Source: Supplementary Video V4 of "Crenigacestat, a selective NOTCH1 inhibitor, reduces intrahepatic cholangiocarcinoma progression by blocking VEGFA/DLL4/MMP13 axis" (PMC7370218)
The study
The authors test Crenigacestat (LY3039478), a γ-secretase inhibitor that prevents release of the NOTCH intracellular domain, in bile duct cancer cell lines and in mice carrying a patient's tumour, and ask whether it acts on blood vessel formation.

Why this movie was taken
It is one of four time-lapse films of an in vitro angiogenesis assay. Human umbilical vein endothelial cells (HUVECs, 14,000 per well) were seeded in pure Matrigel and treated at the same time with DMSO (control), LY3039478 (1 µM), recombinant MMP13 protein (a matrix metalloproteinase, 50 ng/ml), or LY3039478 and MMP13 together. The caption does not name the treatment; from the order in the methods this is probably the combination, but that is unsure. Single panel, inverted bright-field microscope, ×4 magnification, 37 °C and 5% CO2, no fluorescent marker. The methods give 10 h of filming, the results mention 18 h of treatment; frame interval not stated. No clock or scale bar is visible in the first and last frames.

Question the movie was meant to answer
How does the arrangement of the endothelial cells change over time under this treatment, and do they form capillary-like tubes or not?

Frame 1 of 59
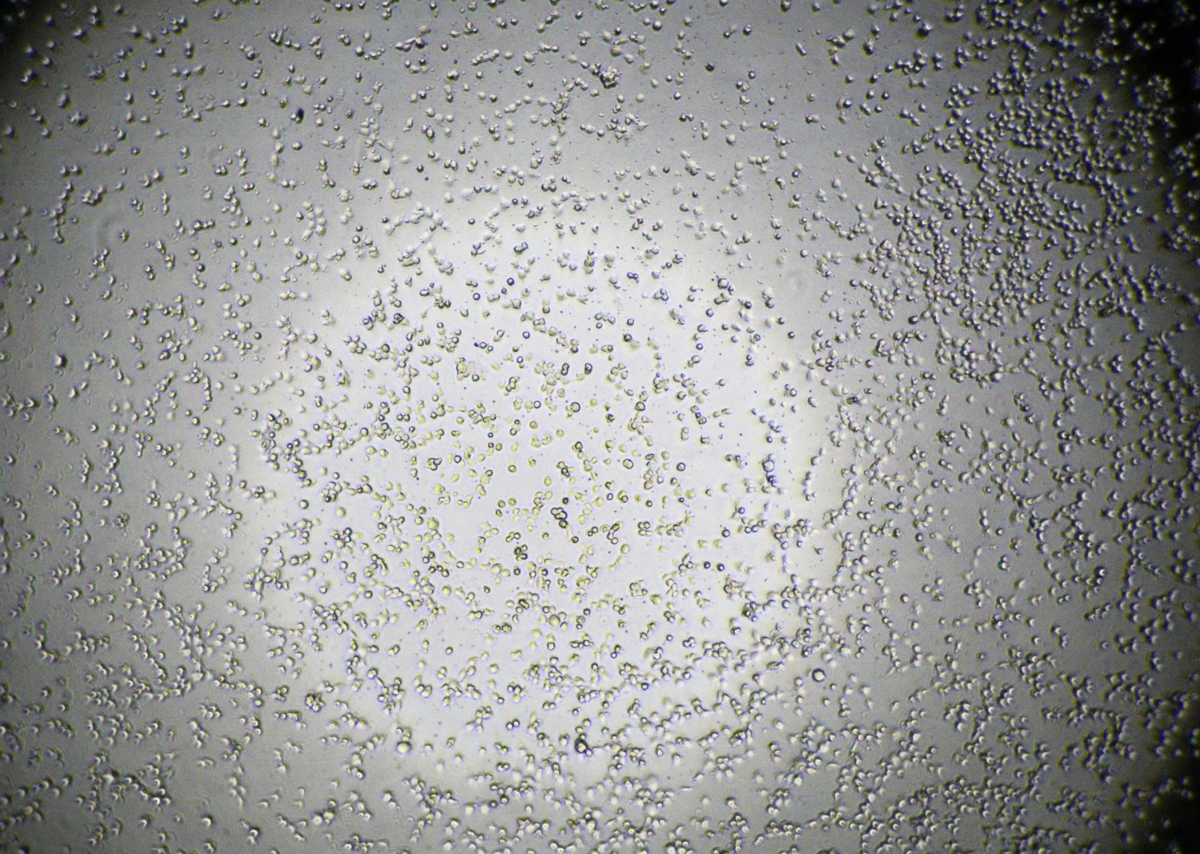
The system is a population of human umbilical vein endothelial cells freshly seeded on Matrigel, a basement-membrane gel rich in laminin and collagen IV. On such gels, endothelial cells normally grip the matrix through integrins, spread, and pull on it with actomyosin. The strained matrix and cell contacts guide neighbours toward each other, and within hours they join into cords that enclose empty meshes, largely by rearrangement rather than division. Notch signalling between neighbours helps set endothelial behaviour in sprouting vessels. LY3039478 blocks the γ-secretase cut that frees the NOTCH intracellular domain, while MMP13 cleaves matrix proteins and might ease migration or release bound growth factors. If this is the combination well, which is unsure, the test is whether added MMP13 restores network formation under Notch inhibition.

At this moment the cells have not organised. Nearly all are still rounded, as expected soon after detachment and seeding, and they lie singly, in pairs or in small clumps and short rows, with no elongated cells bridging the gaps. Those rows probably reflect chance settling or first contacts, not cords. The cells are crowded toward the upper right and sparser elsewhere, so local density may later shape where connections form, independently of treatment.

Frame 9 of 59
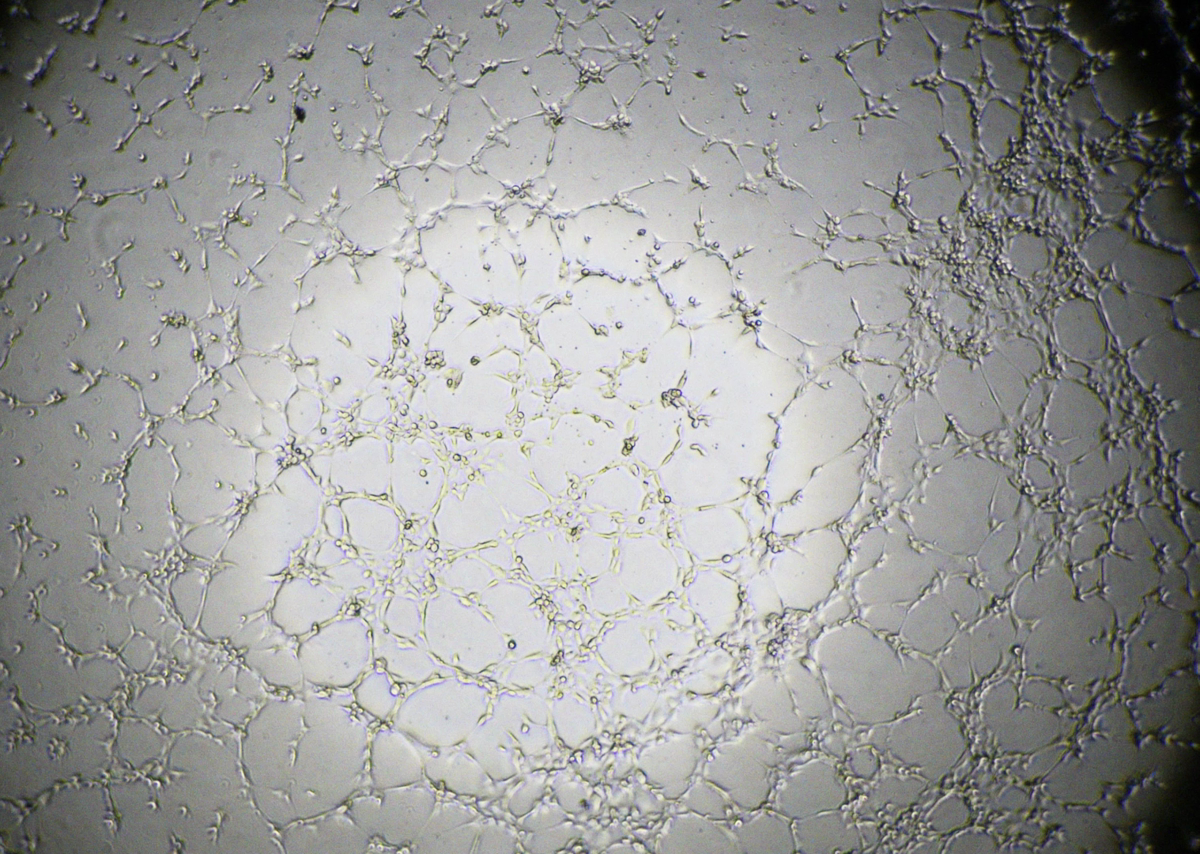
The endothelial cells have attached, elongated and assembled into a capillary-like network, so whatever this well contains does not block the first steps of tube formation. The cells stay mostly round at first, then stretch into spindles and join end to end. Chains appear before closed loops, and the first meshes close where cells are moderately dense, below the centre. Cells leave the spaces between cords and gather along them and at multicellular nodes, so the meshes open mainly by migration and traction on the gel, with no sign that division is needed.

Density shapes the result, as suspected: the most crowded region has not resolved into cords but holds broad patches in which clusters of rounded cells are joined by flat, spread ones, while the sparse upper left still holds short, unconnected segments, probably because neighbours there are too far apart to sense each other's pull.

The other three wells of the assay also carry networks by a comparable stage, so early network formation does not tell the treatments apart. Bright-field cannot show whether the cords have lumens.

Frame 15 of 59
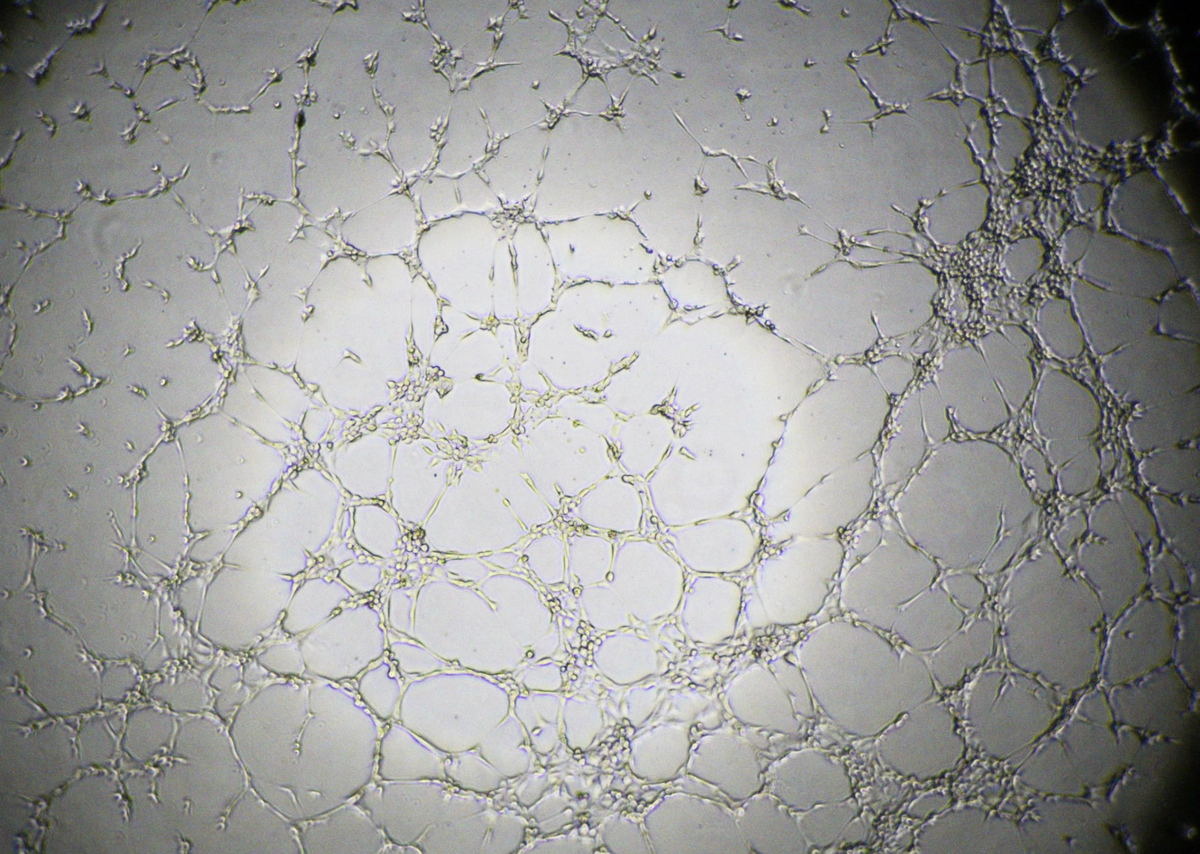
The endothelial network is shifting from making connections to tightening and coarsening them. Cords have become smoother and straighter, bordering wider, rounder meshes, and many small spaces and loose cells between them have gone as cells joined cords or nodes. Actomyosin pulling through cell junctions and the gel probably drives this: links under tension straighten, and cells are drawn into the stronger strands.

The crowded upper right shows it best. Flat cells that had spanned the spaces between strands withdraw progressively, leaving clear openings and packing into dense islands of rounded cells joined by taut cords. Here cell–cell cohesion and contraction probably outweigh spreading on the matrix, so these are aggregates more than tubes.

Around the upper middle, chains have joined into larger loops, but the sparse upper left still has isolated cells and fragments, supporting the density limit. No cord network is collapsing overall; without the companion films, neither this persistence nor the coarsening can be credited to MMP13.

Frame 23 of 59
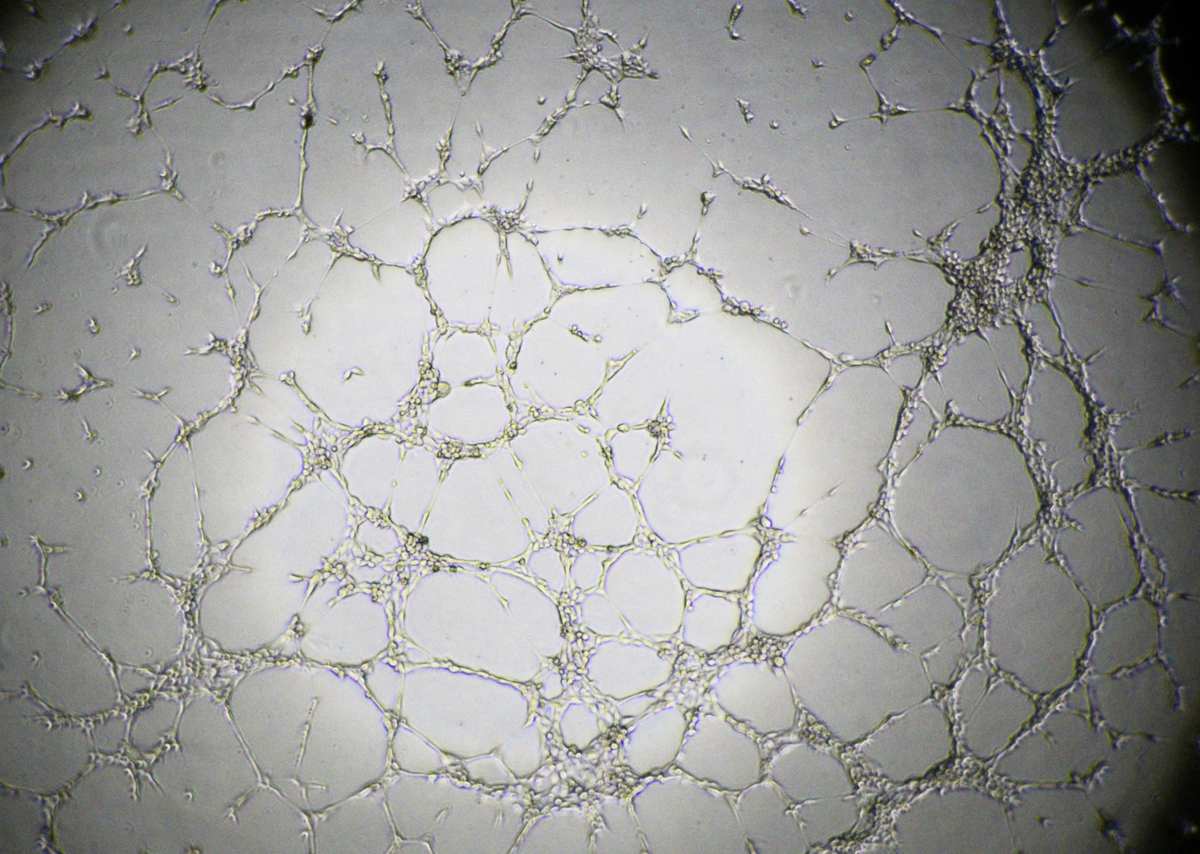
The endothelial cells are pruning and merging links as the network coarsens, so fewer but thicker cords carry it. Below the centre, two near-parallel strands draw together, eliminating the narrow mesh between them and leaving one cord. Higher up, a bridge spanning a loop is lost, leaving a short spur, while loose cell clusters nearby line up into a continuous band. These shifts are gradual, fitting cells pulling on shared junctions and gel: adjacent strands zip together, while weakly held bridges probably retract. MMP13 digestion of the gel could also loosen anchorage, but bright-field cannot separate the two.

In the crowded upper right, cells pack further into a dense band and the gap within it shrinks, so cohesion still dominates there.

Toward the upper left, fragments have joined into longer chains, although isolated cells remain. Low density therefore seems to delay connection rather than prevent it. The network remains connected, but fewer meshes now need not mean weaker tube formation.

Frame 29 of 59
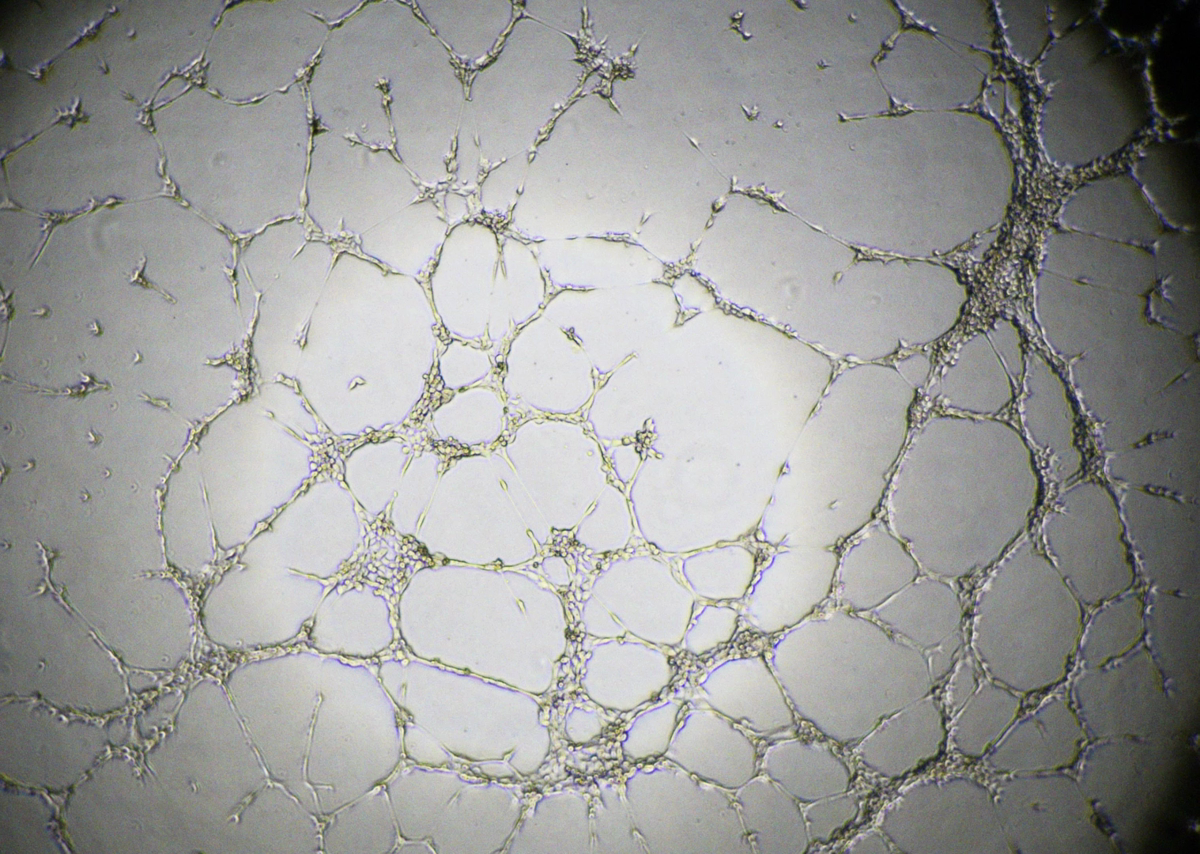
The endothelial cells keep coarsening the network, now mainly by drawing the smallest meshes shut. Left of the central mesh, loose branched cells and the small gaps among them gather progressively into one compact island of rounded cells, still anchored by taut cords. In the crowded upper right, the remaining gap closes and neighbouring strands merge into a dense band. Shared tension and cell–cell adhesion probably favour this: cells around a small opening can pull together, while the large meshes beside it persist with smooth, curved borders. Cell gathering can account for the denser islands without invoking division.

Other links are failing. On the right of the upper-middle loop, the link toward the arch over the large open space loses its cells until a fine thread spans the gap beyond a short stump, and below the centre a short side branch is drawn back into its node. Poorly populated strands seem to lose out to thicker ones.

Toward the upper left, cells still join chains into a broad loop, so construction and pruning overlap, with timing set by local density. Isolated cells there remain stranded. The network persists, but its treatment dependence is unresolved.

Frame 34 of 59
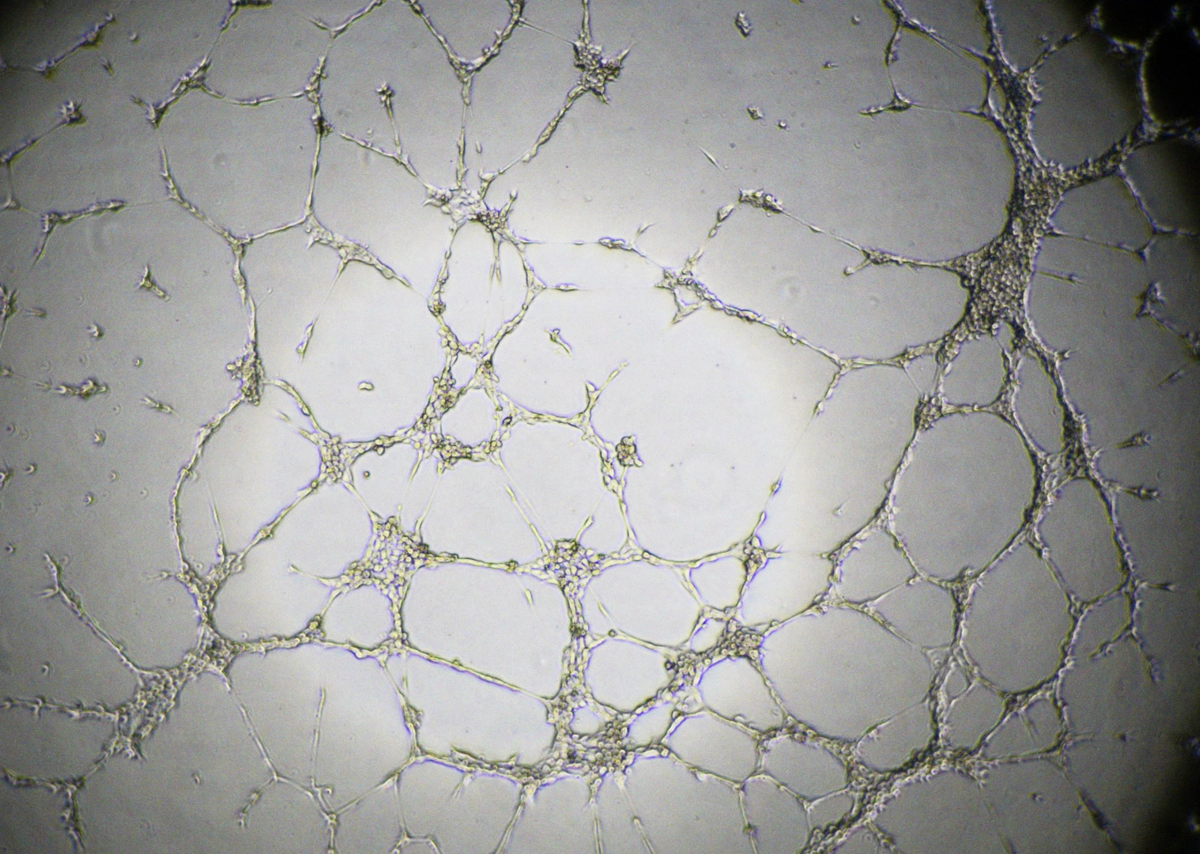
The endothelial network is still exchanging connections under tension, gaining some long links while others are drawn thin. In the upper middle, cells extend a chain from the V-shaped junction down to the branched cluster below, and this cluster's side branch also reaches the neighbouring cord to its left. Farther left, a free spur reaches a nearby node and closes a large mesh. So new junctions still form late, probably because extending cells and aligned, strained gel guide them across gaps.

Nearby, the cord anchoring the upper-middle loop on its left is stretched out, so that only a fine process joins its multicellular part to the loop, but contact holds. The loop narrows over the same interval and its left wall shifts inward, away from that anchor, which suggests that the loop's own contraction is stretching the link.

Below, cells close the small opening inside the central node, and an outlying cell cluster is drawn toward its cord. Isolated cells remain stranded on the far left. The network persists, with cell cohesion still enlarging nodes, but this alone does not identify the treatment.

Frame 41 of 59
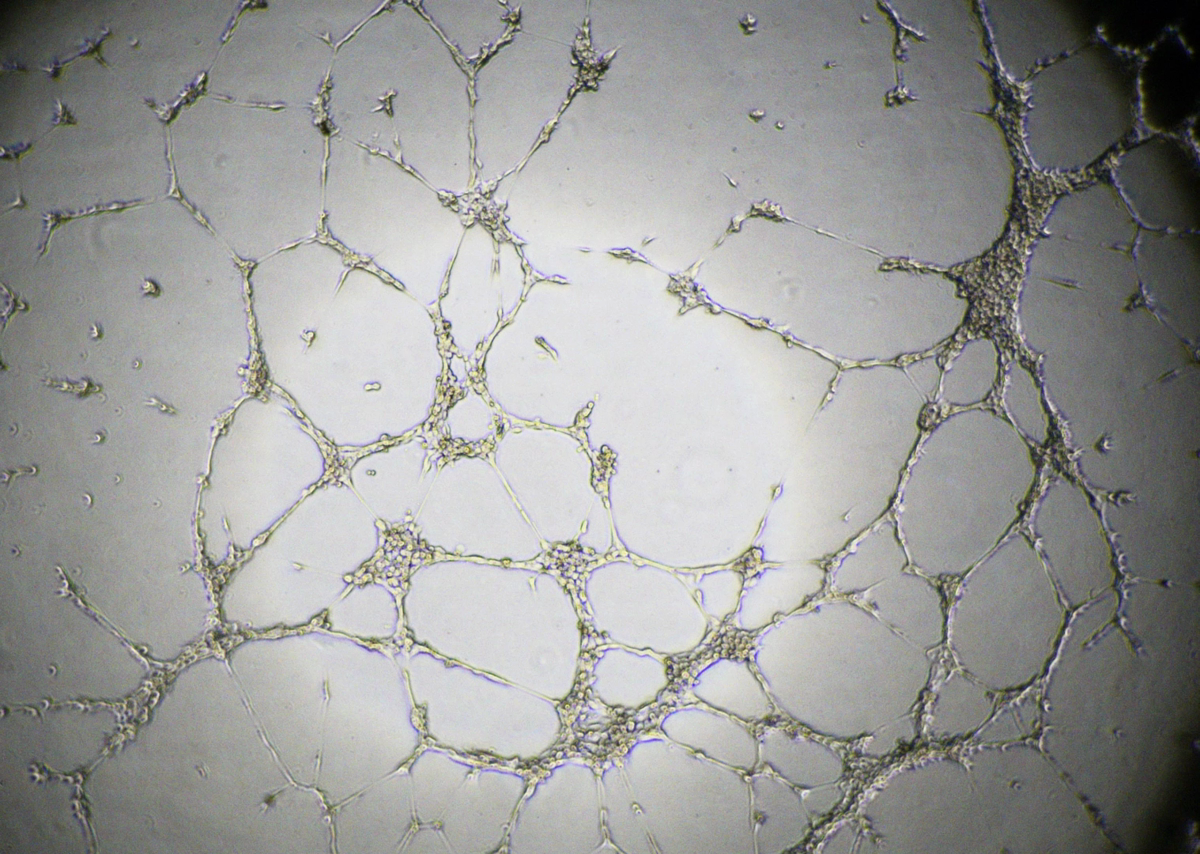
The endothelial network has tipped toward contraction, losing more weak links than it gains. Right of centre, the long bridge across the largest open space thins stepwise to a thread and then parts, leaving a cell at the tip of one stump while the opposite spur shortens. At the upper right, both fine links to a short chain part, leaving it detached from the crowded band. These slender strands, only a cell or so thick, probably give way when tension exceeds their adhesion.

Multicellular strands instead compact: the cluster beside the central cord is drawn into it, and cells in the lower diagonal cord pack more tightly. Some stranded cells that had been spindle-shaped are now rounder, suggesting weakening spreading, though not necessarily death.

Other thin links survive. The fine process joining the left cord to the upper-middle loop holds, and toward the upper left one chain that had drawn out to a thread beside its node is refilled by cells, even as a neighbouring chain thins. A thread can therefore be a reversible state as well as a step to breakage.

The main cords hold. The other wells of this assay also lose meshes over these frames, so pruning itself looks like normal ageing of such networks and cannot be assigned to inhibitor or MMP13.

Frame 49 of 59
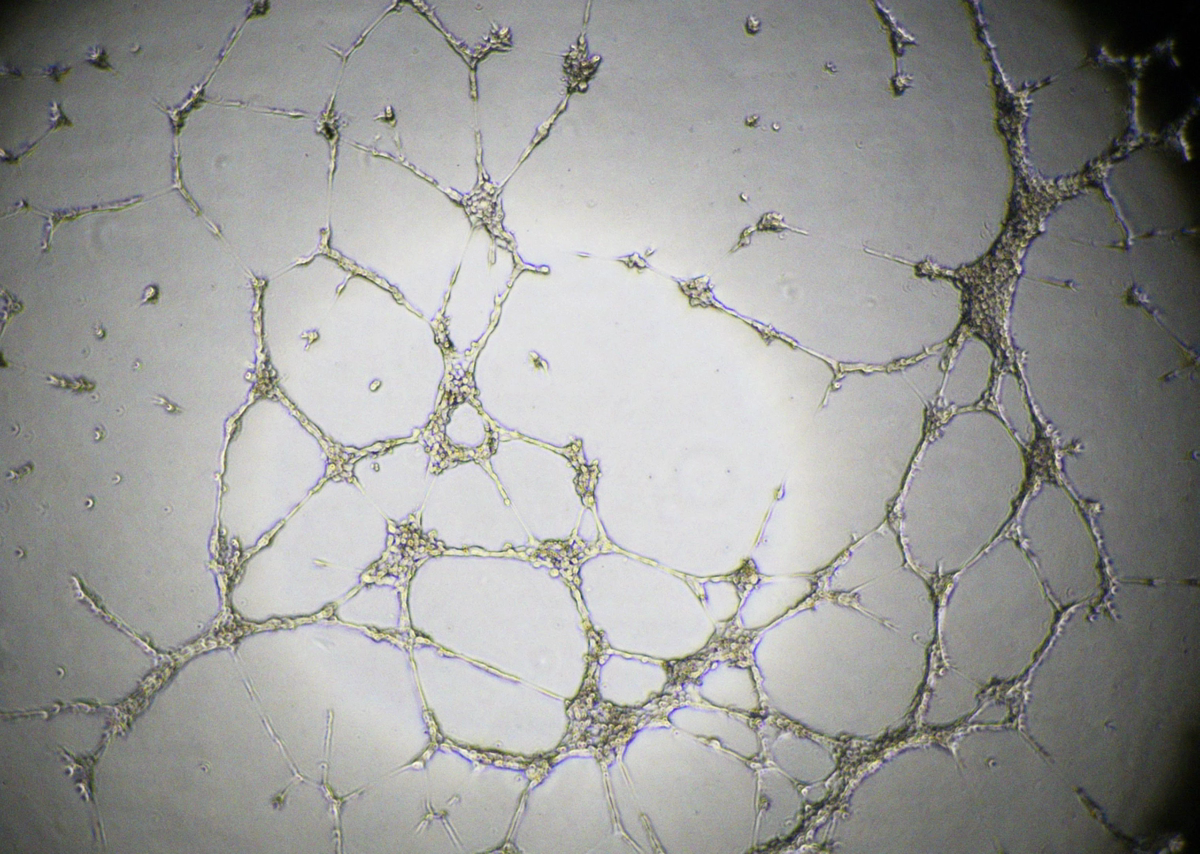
The endothelial network is losing its thinnest spans as cells withdraw into better-populated cords and nodes. The arch bordering the large open space thins and then parts on both sides of its small cluster, first toward the crowded band, leaving that cluster isolated with short processes. In the strut below the small central ring, cells withdraw from the lower node but leave a fine thread that still spans the gap, and the late-formed chain below the V-shaped junction also empties in its middle to a thread. A plausible sequence is that cells move toward stronger strands, so only drawn-out processes hold the span until tension breaks their contacts. Gradual thinning before separation fits this better than abrupt cell loss.

Cohesion meanwhile tightens the core. The lower walls of the upper-middle loop zip together above the ring, and the lower central node and the crowded right-hand cords compact. On the left of that loop, cells advance along the fine process and shorten the bare stretch, so a weakened link can recover, though the loop's upper left wall has thinned.

Toward the upper left and upper right, more links fade or open. The main meshes survive, so this is progressive pruning rather than collapse. Contraction, reduced matrix adhesion or MMP13 digestion could each contribute.

